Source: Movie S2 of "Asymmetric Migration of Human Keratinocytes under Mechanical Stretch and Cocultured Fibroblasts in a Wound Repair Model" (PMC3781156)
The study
The authors culture human HaCaT keratinocytes and human dermal fibroblasts on an elastic PDMS membrane in a home-built tensile device, alone or together, with or without a static 20% stretch, and measure how the cell layers migrate along the membrane's long axis.

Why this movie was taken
It illustrates the lateral migration assay. HaCaT cells were seeded as a band about 8 mm wide in the centre of a collagen I-coated membrane; this movie follows the side used for the rightward measurement, and Movie S1 the leftward side. The text cites both for cells cultured alone; whether this membrane was stretched is not stated. Greyscale images from a CCD camera on an inverted microscope; no fluorescent marker is mentioned. Single view, labelled Day 0 to Day 6. The paper gives an imaging interval of about 24 h; the file has 210 frames but only about 31 distinct ones. The width of the picture differs between first and last frames. Dark crossing lines are visible; the paper does not say what they are. No scale bar.

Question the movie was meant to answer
Does the position of the cell layer's edge change over six days, and if so, how and by how much?

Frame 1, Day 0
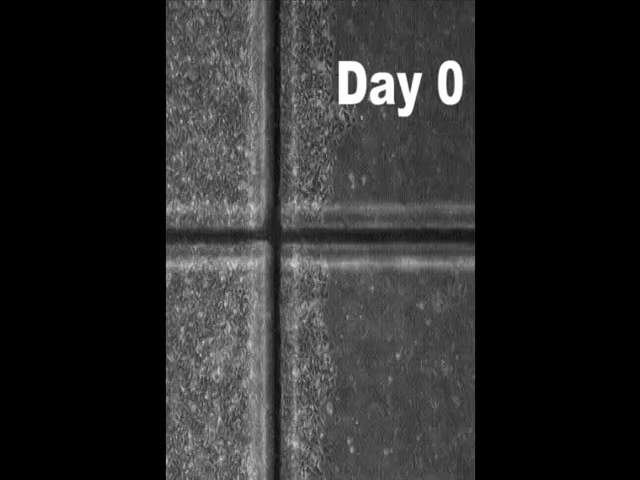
HaCaT keratinocytes, an immortalised human epidermal line, form a crowded sheet here that ends at open collagen I-coated PDMS. In such sheets, cadherin junctions and desmosomes are known to couple neighbours, while integrins grip the collagen. Cells at a free margin can extend lamellipodia and pull on followers, and division behind them adds cells. The assay asks how far this margin travels along the membrane over six days. Edge position alone cannot separate crawling from growth or from cell spreading, and whether this membrane is under static stretch is not stated.

At Day 0 the keratinocytes cover one side almost continuously, and their margin lies a short way beyond the dark line that runs roughly parallel to it. That margin is fairly straight with small irregularities, as expected from a seeded band that has not yet advanced; no long fingers of cells project from it. Bright, rounded bodies within the sheet could be dividing, loosely attached or dying cells. The sparse specks on the open side may be stray cells or debris. The crossing lines are probably reference marks, useful for judging movement if they are fixed to the membrane. Individual cell borders and lamellipodia are not resolved, so migration cannot yet be inferred.

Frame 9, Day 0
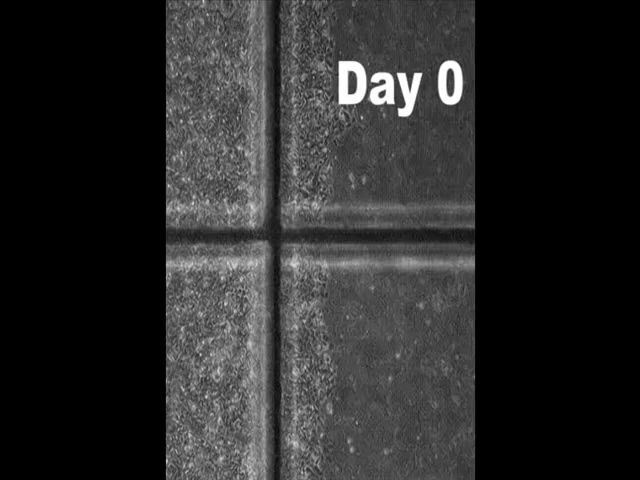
The keratinocyte sheet shows no biological change here: its margin, the small bulges along it and the stray bodies on the open collagen all keep their places relative to the crossing lines. The finer grain now seen in the sheet is video compression settling, not cells dividing or rearranging. Because the clock still reads Day 0 and images were taken about a day apart, these frames are probably one exposure held on screen, so the stillness does not show that the cells are stationary.

The useful result is a baseline. Keratinocytes occupy roughly the first quarter of the visible membrane beyond the line that runs alongside their margin, leaving the rest almost bare. If that line is fixed to the membrane, later widening of this strip would measure net advance of the sheet, although crawling, spreading and proliferation could all contribute to it.

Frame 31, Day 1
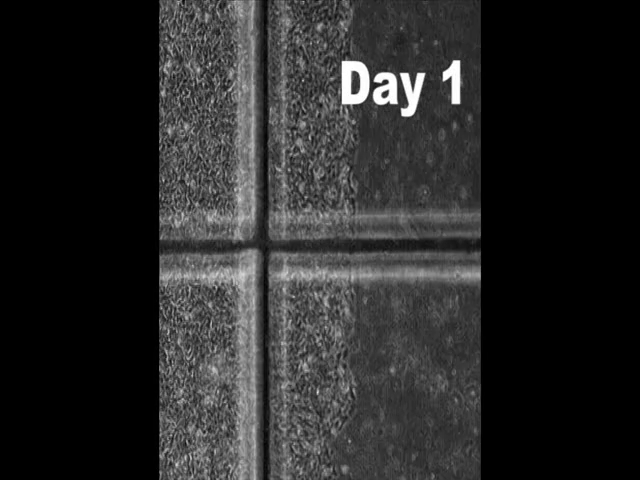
The keratinocyte sheet has advanced onto the open collagen as a coherent front. Measured from the dark line alongside it, the covered strip is roughly 1.5 times as wide as at Day 0 and now takes up about two-fifths of the visible membrane beyond that line. Spots on the bare collagen keep their places relative to the cross apart from a magnification about 4 to 5% higher, which accounts for only a small part of the gain, so the cells have moved over the membrane.

The front moved broadly: cells on either side of the small Day 0 bulge have nearly caught up with it, while one stretch farther along lags as a shallow notch. No cells have visibly detached ahead and no gaps have opened behind, which fits junction-coupled collective migration. Because the sheet stays crowded as it gains area, division or flattening of cells probably contributes too. The coarser texture could reflect cell spreading, but a change in focus or contrast would look similar. One daily step cannot show whether the advance was steady.

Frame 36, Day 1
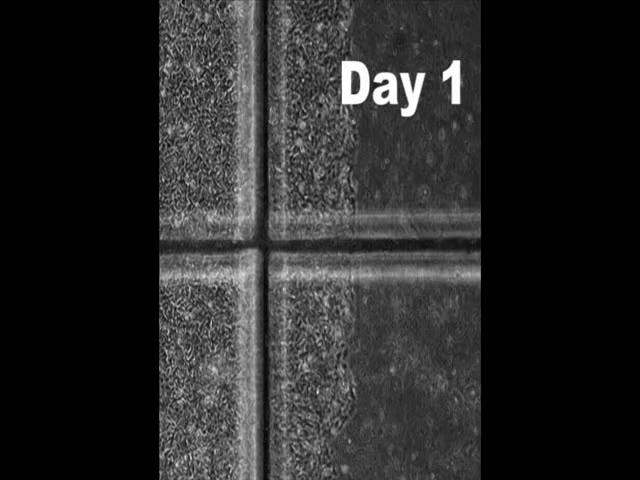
The keratinocyte sheet shows no further advance here. Its margin, the shallow notch and the bright bodies within the sheet all hold their places relative to the crossing lines, and the clock still reads Day 1. This is probably the same daily exposure held on screen, so the stillness does not mean that the front has paused or that cells behind it have stopped moving or dividing.

The sheet's grain sharpens slightly with no cell changing position, as it did during the Day 0 hold. Part of the coarser texture noted on reaching Day 1 was therefore probably video compression, which weakens it as a hint of cell spreading. The gain in covered area still stands, but how far crawling, flattening and division each contributed remains open. The Day 2 exposure will be the first test of whether the front keeps its pace and whether the lagging cells at the notch catch up.

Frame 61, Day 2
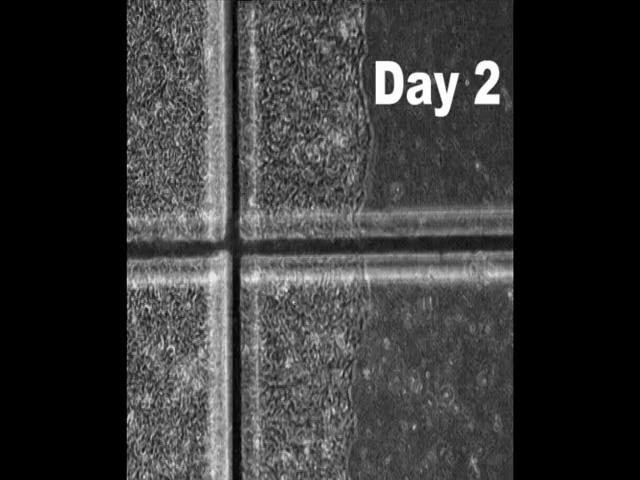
The keratinocyte sheet keeps advancing as one coherent front, and the covered strip beyond the dark line is now about 1.5 times its Day 1 width. A ring-like body on the open collagen keeps its distance from that line while the margin closes more than half the gap to it, so the cells have gained ground and the line appears fixed to the membrane. The day's advance is about one and a half times the first, so the front shows no sign of slowing; a slow first day would fit cells still settling after seeding, but one pair of steps cannot show that.

Cells at the Day 1 notch have largely caught up, advancing farther than most of their immediate neighbours, whereas a broad bulge leads elsewhere. Junctional coupling and tension along the margin could even out such lags. A thin, smooth rim now borders part of the bulge, possibly flattened lamellae of leading cells, though an optical edge effect could mimic it. The sheet behind remains without gaps, so proliferation or flattening probably still supplements crawling.

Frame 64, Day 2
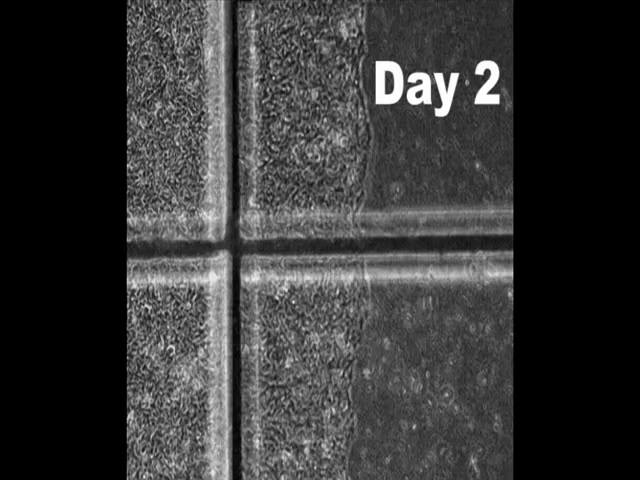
The keratinocyte sheet shows no biological change here. Its leading bulge, the stretch of margin that lags farther along and the ring-like body on the open collagen all keep their distances from the crossing lines, and the clock still reads Day 2. As in the earlier holds, this is probably one daily exposure kept on screen, so it does not show that the cells have paused. The slight shifts in the sheet's grain are no larger than compression flicker and are not cells rearranging.

The smooth rim along the bulge stays put while that grain changes, so it is unlikely to be a compression artefact. Flattened lamellae of the leading cells and an optical halo at the sheet's edge both remain possible. Combining the two daily gains, the keratinocytes now cover a strip about 2.2 to 2.4 times as wide as at Day 0, the reference for judging whether they keep their pace at Day 3.

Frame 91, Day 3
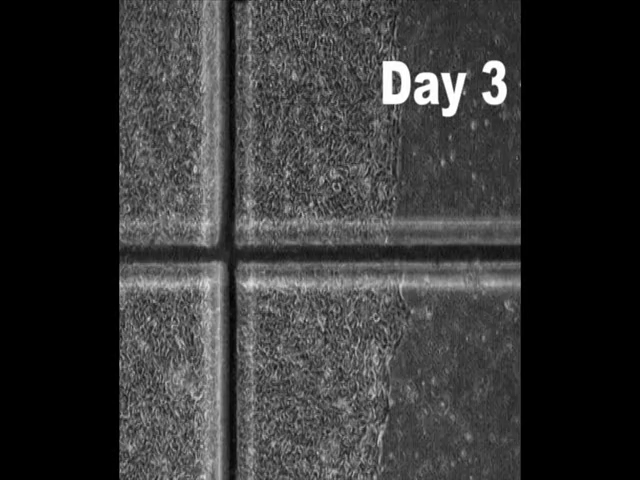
The keratinocyte sheet keeps expanding over the open collagen, and its covered strip beyond the dark line is now about 1.3 times its Day 2 width, or roughly three times that at Day 0. The percentage gain falls because the strip is wider, but the distance gained is similar to earlier days, so the front shows no clear slowing. It has reached about where the ring-like body lay, and that body is no longer distinguishable.

Cells at the Day 2 bulge gained less ground than those across the crossing line, where a new lobe leads. This turnover fits cells pulled along by coupled neighbours rather than fixed leaders, though local growth could also contribute. The smooth rim persists on parts of the advanced margin, so it belongs to the sheet's edge, as lamellae or an optical halo. The grain looks drawn out parallel to the margin, but specks on bare membrane do too, so this is not evidence of cell alignment.

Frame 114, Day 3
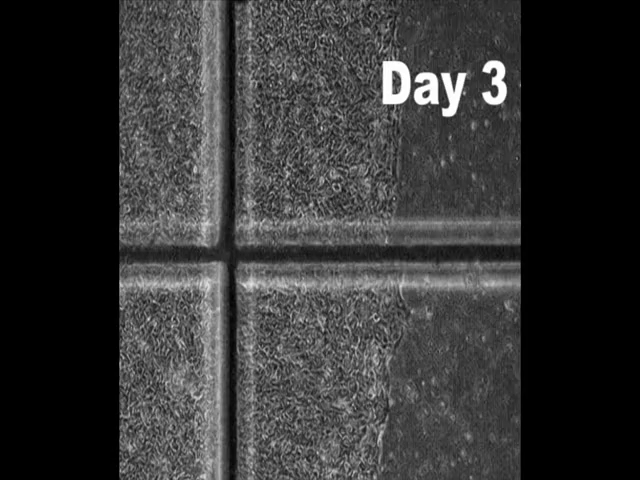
The keratinocyte sheet shows no biological change here. Its new lobe, the stretch that lags beyond it and the ring-shaped bodies within the sheet all keep their distances from the crossing lines, and the clock still reads Day 3. This is probably one daily exposure kept on screen, so it says nothing about whether the cells paused.

As the image settles, the sheet's grain loses most of its stretch parallel to the margin and runs in mixed directions. This supports reading that stretch as compression rather than cell alignment. The smooth rim persists, still either lamellae or an optical halo.

The keratinocytes cover a little over half of the visible membrane beyond the line, only about twice the Day 0 fraction, because the picture now takes in almost half as much membrane again on the open side. Spots fixed to the bare collagen keep their distances from the cross to within a few per cent, so the roughly threefold gain in strip width since Day 0 stands.

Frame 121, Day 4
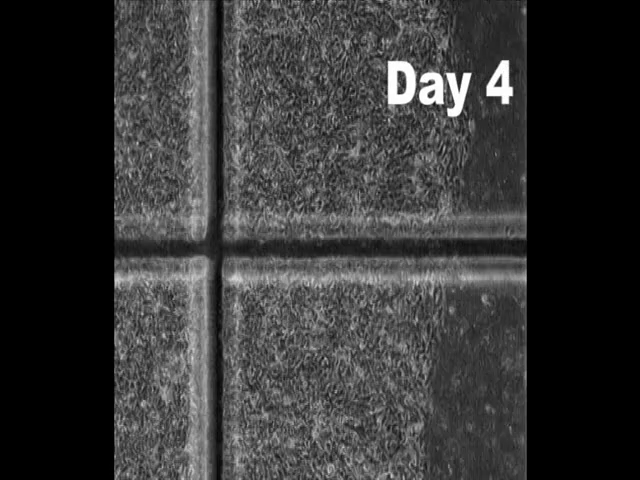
The keratinocyte sheet makes its largest daily advance so far, without visible gaps. Its covered strip beyond the dark line is about 1.4 times as wide as at Day 3, and the ground gained is roughly one and a half times the previous day's, along every visible stretch of the front. A bright body on the open collagen roughly keeps its distance from that line while the margin closes on it, and the sheet has reached the positions of others that lay nearer. Faster crawling, added growth or a longer interval between exposures could each explain the large step.

The Day 3 lobe has lost its lead to cells across the crossing line, which gained the most, further evidence that leadership changes within a coupled front. Because cells behind remain crowded, division or flattening probably still contributes. The smooth rim is no longer clear and the edge looks more ragged, which could reflect altered leading cells or merely focus and compression.

The strip is now about four times its Day 0 width. It covers about three-quarters of the visible membrane beyond the line, against a quarter at Day 0, but the picture also takes in more membrane than it did then.

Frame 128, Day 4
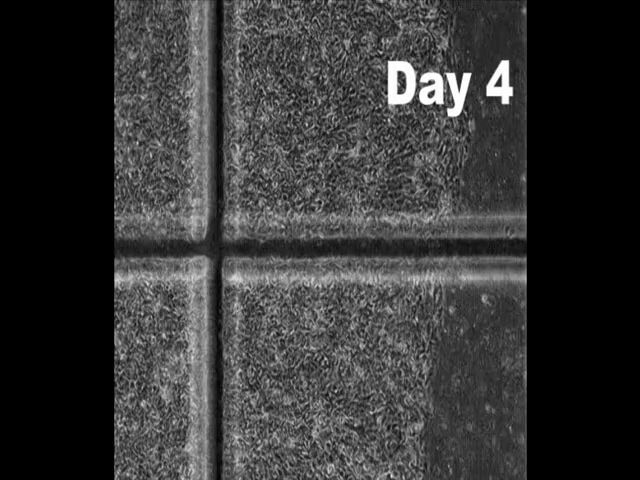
The keratinocyte sheet shows no biological change here. Its ragged margin, the cells leading across the crossing line and the bright bodies on the open collagen all keep their distances from the lines, and the clock still reads Day 4. This is probably one daily exposure kept on screen, so it does not show that the front has paused.

The sheet's grain again sharpens from drawn-out streaks into mixed directions while its larger landmarks stay in place, so those streaks were not cell alignment. The margin stays ragged and no clear smooth rim returns as the grain settles. That makes compression a weaker explanation for the rim's loss, leaving altered leading cells or a change in focus.

Only about a quarter of the visible membrane beyond the line remains bare. At the pace so far, parts of the front could leave the view by Day 5 or 6, when the picture would give only a minimum advance.

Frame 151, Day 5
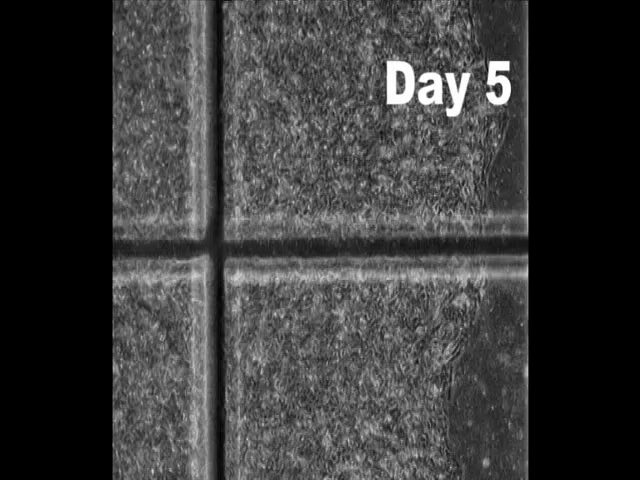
The keratinocyte sheet advances again without visible gaps, but the gain is much smaller: the covered strip beyond the dark line is about 1.1 times its Day 4 width and about 4.4 times that at Day 0. The sheet gained less than half the previous day's ground, close to its Day 1 step and below the average since Day 0. After one unusually large step this is only a hint of slowing. The whole front remains in view, so its position can still be measured.

On the formerly lagging side, cells near the crossing line and cells well away from it gained more than those between, leaving a shallow bay, which fits uneven pulling within a coupled front. The smooth rim is back along the leading lobe and the bay. Behind it, streaks follow the margin even where it slants, unlike the earlier compression streaks, so border cells may be elongated along the edge, perhaps under tension. The brighter patches within the sheet could be crowded or layered cells, or merely a focus change.

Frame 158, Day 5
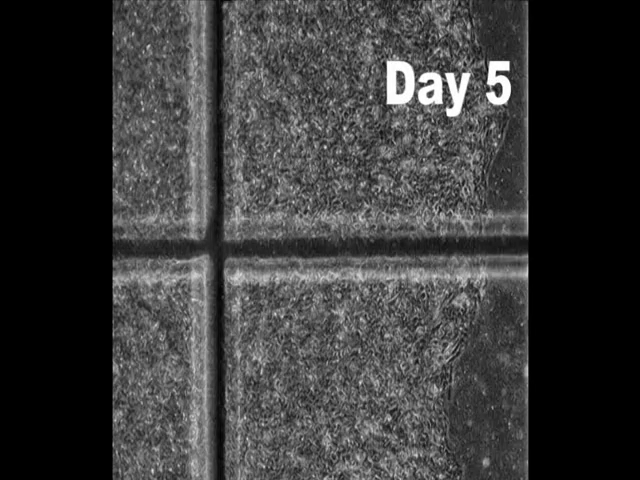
The keratinocyte sheet shows no biological change here: its leading lobe, the shallow bay and the bright bodies on the open collagen keep their distances from the crossing lines, and the clock still reads Day 5. This is probably one daily exposure kept on screen, so it neither supports nor weakens the hint of slowing.

As the image settles, the sheet's interior grain sharpens into mixed directions, but the streaks beside the slanting margin stay in place and still run along it. They are therefore probably real structure, either border cells elongated along the edge or small folds in the sheet, although optical fringes at the edge could add to them. The smooth rim also persists.

Only about a tenth to a quarter of the visible membrane beyond the line remains bare, depending on the stretch of front. Another day at the average pace could carry the leading lobe out of view, while cells in the bay should stay measurable.

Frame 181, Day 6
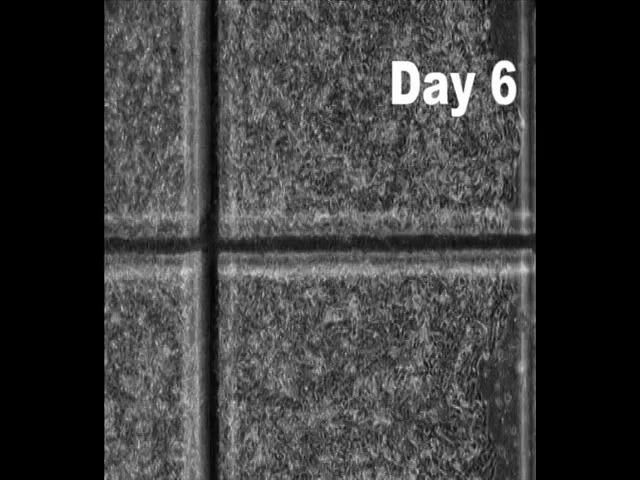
The keratinocyte sheet keeps advancing without visible gaps, and its covered strip beyond the dark line is about 1.1 to 1.2 times its Day 5 width. Cells in the bay gained the most ground, about twice what the tip of the leading lobe appears to have gained, so the margin is straighter. As with the earlier notch, this fits tension and coupling along the margin evening out lags, though local growth or spreading could also contribute.

The strip is now roughly five times as wide as at Day 0. The day's average gain exceeds that of Day 5 and is close to the six-day mean, so the hint of slowing is not borne out. The lobe has reached the fringe of what looks like a second reference line, which partly hides its margin; its small gain is therefore uncertain. The front has not clearly left the view. The drawn-out interior grain again resembles compression, not alignment.

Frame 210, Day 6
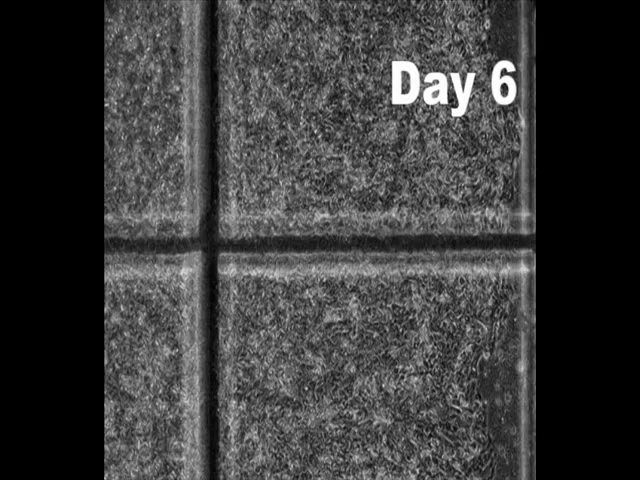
The keratinocyte sheet shows no biological change here: its margin, the bright patches within it and the bodies on the remaining bare collagen keep their distances from the crossing lines. With the clock still at Day 6, this is probably the same exposure held on screen, so it is no evidence that the front has stopped.

As the drawn-out grain sharpens into mixed directions, curved strands stand out near the front, while the sheet behind the dark line looks more speckled. The grain is no coarser at the front than behind, so it does not show that margin cells are larger; the strands could be elongated cells or small folds, and uneven focus could add to the difference. Those beside the former bay curve in several directions, with only some following the margin, which weakens the Day 5 idea of border cells aligned by tension.

The edge therefore did move, to roughly five times the Day 0 strip width. Crawling, spreading and division remain unseparated.

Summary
HaCaT keratinocytes expanded as a continuous sheet over open collagen I-coated membrane. In other epithelial sheets, integrins provide grip, margin cells pull coupled neighbours and division adds cells behind. Followers also matter: in HaCaT monolayers elsewhere, traction and stress rise in cells behind a future leader before it emerges (PMC6110746). Here only the outcome is visible: at Day 0 the margin lay a short way beyond the dark reference line, and it stood farther out at each daily exposure through Day 6, with no visible gaps or cells clearly breaking away. Leadership changed along the front. Cells at the Day 1 notch largely caught up by Day 2, the Day 3 lobe lost its lead by Day 4, and the Day 5 bay partly filled by Day 6. Frames between daily steps are probably held exposures and say nothing about pauses. The sheet stayed crowded over a larger area, so division, flattening or supply from the band probably supplemented crawling. Cell borders are unresolved, so these contributions cannot be separated.

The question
Yes: the keratinocyte edge moved outward. Measured from the reference line, the covered strip was about 1.5 times its Day 0 width at Day 1, just over 2 at Day 2, nearly 3 at Day 3, 4 at Day 4, 4.4 at Day 5 and 5 at Day 6. The picture widens on the open side as the days pass, but spots on the bare membrane show that scale changed by only a few per cent. The average advance was about two-thirds of the Day 0 strip per day. It was uneven, largest into Day 4 and small into Days 1 and 5, without a steady decline. In Movie S1 the opposite margin also moves outward, which fits a spreading band rather than a drifting one. The fold values depend on where the line happens to lie and are not the expansion of the whole band. The movie answers direction and relative amount clearly, but absolute distance, mechanism and any stretch effect not at all. The daily frames, especially Days 0, 3 and 6, show this.

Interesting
1. Leading stretches changed and lagging ones caught up. Tension and junctional coupling could even out the margin, although local growth could too. The changes are clear, the cause uncertain. Hourly tracking with traction measurements, with and without E-cadherin blockade, would test it.

2. The sheet kept advancing without visibly thinning into gaps, with one step, into Day 4, about one and a half times the next largest. Proliferation may replenish the space opened by crawling, and an unequal imaging interval could exaggerate that step. The mechanism is a guess. Exact exposure times, nuclear tracking and EdU labelling, with mitomycin C to block division, would separate the contributions.

3. Streaks followed part of the Day 5 margin, and curved strands lay near the Day 6 front, though the grain there was no coarser than behind. Border cells may be elongated or folded into layers, but focus and compression make this low confidence. At the opposite margin, in Movie S1, elongated texture at the front is clearer, so cell elongation is plausible. Membrane and nuclear labels with confocal sections would show cell area, orientation and layering; keratin and vinculin staining could test for spread, load-bearing cells.

